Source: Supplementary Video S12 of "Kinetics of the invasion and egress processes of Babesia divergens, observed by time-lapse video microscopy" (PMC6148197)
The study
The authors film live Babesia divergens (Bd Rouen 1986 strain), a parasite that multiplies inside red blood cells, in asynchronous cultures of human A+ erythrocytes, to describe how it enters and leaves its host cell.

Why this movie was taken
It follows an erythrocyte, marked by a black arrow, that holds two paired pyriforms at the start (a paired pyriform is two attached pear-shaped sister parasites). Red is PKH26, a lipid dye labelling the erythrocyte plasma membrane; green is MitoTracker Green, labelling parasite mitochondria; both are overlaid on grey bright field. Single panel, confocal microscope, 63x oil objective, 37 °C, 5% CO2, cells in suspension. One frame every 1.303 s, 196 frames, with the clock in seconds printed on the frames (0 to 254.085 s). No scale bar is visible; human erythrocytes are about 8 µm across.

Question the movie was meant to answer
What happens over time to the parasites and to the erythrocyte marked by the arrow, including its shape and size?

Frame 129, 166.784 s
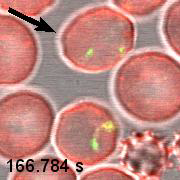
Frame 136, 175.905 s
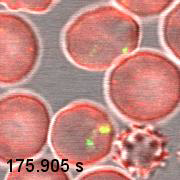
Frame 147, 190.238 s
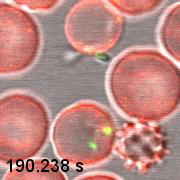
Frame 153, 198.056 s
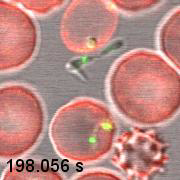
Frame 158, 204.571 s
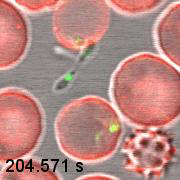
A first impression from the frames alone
The host becomes rounder and narrower before its refractive rim is lost, and parasites appear outside only after that. Seen in frames: PKH26 over the cell centre fades from about 177 s (clear at 181 s). The membrane folds inward at 182-184 s while the rim is still bright, the rim dims at 185.0-186.3 s, and a body protrudes at 187.6 s. Inference: the host approaches a sphere while still holding haemoglobin. That could come from ion and water entry through a selective leak, or from loss of spectrin-based shape control, before a larger lesion lets haemoglobin out. A simple mechanical puncture by a moving parasite would predict parasite protrusion at or before rim loss. The central PKH26 fade may be the earliest sign of commitment, about 8-10 s before exit.

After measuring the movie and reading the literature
Infected red cell shrinks, rounds, then releases parasites
In 5 of 5 readable events, a Babesia-infected red cell lost its central dye signal and part of its width before its bright edge went and a parasite was seen outside; a later paper already describes the main order of rounding, then escape.

What is untested comes first: nothing in these movies measures volume, ion or water entry, or the size of any hole, so the proposed leak is an inference. What is seen is an order of shape changes. In S12, dye over the centre of the host fades from frame 137 (177 s), from 64 to 36 by 182 s. The outline shrinks from 68.7 to 62.3 pixels by frame 143. A fold appears at 182-184 s. The bright rim collapses between frames 143 and 144 as the cell rounds, and a parasite is outside at 187.6 s.

One part of the first reading is wrong. The host is not rounder before its rim goes: its width-to-length ratio drops from 0.83 to 0.75 and recovers only with rim loss. The ratio dips first in all five readable events.

Across S12, S5, S8, S11 and S13 the fade precedes rim loss in 5 of 5, but by about 7 s only in S12 and by a single frame in S5 and S8. Fade to exit ranges from about 1 to 9 s, so the suggested 8-10 s lead is not general. S4 lost focus and could not be tested.

The rim does not report haemoglobin. Interior darkness, an indirect proxy, outlasts most of the rim in 5 of 5, weakly in S13; in S11 the rim inverts to dark while the interior is unchanged. Parasites leave while the interior is clearing. S8 is the hardest case for the stated order: a parasite bulges at the membrane while the rim is still partly bright, and is outside with three quarters of the darkness left. A hole made by a parasite out of plane is therefore not excluded.

Thickening towards a sphere is the simplest account. With constant membrane area S12 would gain 8-14% in volume, but that gain is built into the assumption, comes from one cell, and the paper's larger mean ghost, 7.29 µm, is too big to be a sphere of normal area. Focus is a limited worry: neighbours are flat in four of five, but changed in S5, and the other infected cell in S12 faded without bursting.

The source paper reports invagination, reduced diameter and optical density, and reads them as parasite pushing. The nearest paper opened, PMC12872469, reports deformation, rounding attributed to permeabilisation, then escape in induced egress, and motility-blocked parasites still round and permeabilise the host. The main finding is therefore known. Left over are two timings in natural egress: the dye fade, and haemoglobin apparently outlasting the rim.

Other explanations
A. Direct mechanical puncture by a moving parasite: about 20% as sole cause. For: a parasite presses or folds the membrane as the fade begins in S5, S8 and S11; in S8 a parasite bulges at f10-11 and is outside at f12 with 76% of the darkness left; S12 has one plane and a one-frame gap, so it cannot exclude a hole. Against: cytochalasin D-treated parasites still permeabilise and round the host, under induced egress. B. Loss of spectrin support or contraction at fixed volume: about 25%; not separable here. C. Focus or z shift: about 7% for the whole sequence. Against: flat uninfected neighbours in 4 of 5. For: S5 neighbour change and drift of the other infected cell in S12. D. Rim loss means haemoglobin loss: disfavoured; in S11 the bright rim turns dark (14 to -18) with the interior still -14, and in S12 f144 the interior is -15.

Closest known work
PMC12872469 (opened by word search): B. divergens induced with 8-Br-cGMP; deformation, then rounding up (2.6±3 s) attributed to permeabilisation, then escape (1±2.4 s); cytochalasin D leaves ruffling, reduced diameter, rounding and phalloidin entry. Same: parasite, order, time scale. Differs: induced rather than natural egress; the passages read give no central membrane-dye fade and no haemoglobin timing. What is left as new: only those two timings, in five natural events. PMC5824807 (opened): P. berghei gametocyte host swells before pore opening; slower, different stage. PMC3564835 (opened): P. falciparum shape change, erythrocyte cytoplasm shrinkage and poration minutes before egress; has a vacuole. PMC10002801 (preprint of the first) and PMC11731718: not opened, search result only.

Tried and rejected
Rounder before rim loss: rejected, the ratio dips first in 5 of 5. '8-10 s before exit' as a general lead: rejected, 1-9 s. Fade as focus alone: rejected in 4 of 5, open in S5. Fade as specific commitment sign: not supported, the other infected cell also fades. Slow precursor over f1-136: central red falls mildly (74 to 64), as in the other infected cell (74 to 58 by f100), so not specific. Rim loss as haemoglobin loss: disfavoured by S11 and S12. Ghost outlines touching the top border (S12, f149 on) not used for shape. S13 neighbour outline failed at its frame 17 and is ignored. Five literature searches found no two-step haemoglobin release in Babesia; they cover only open-access titles and abstracts.

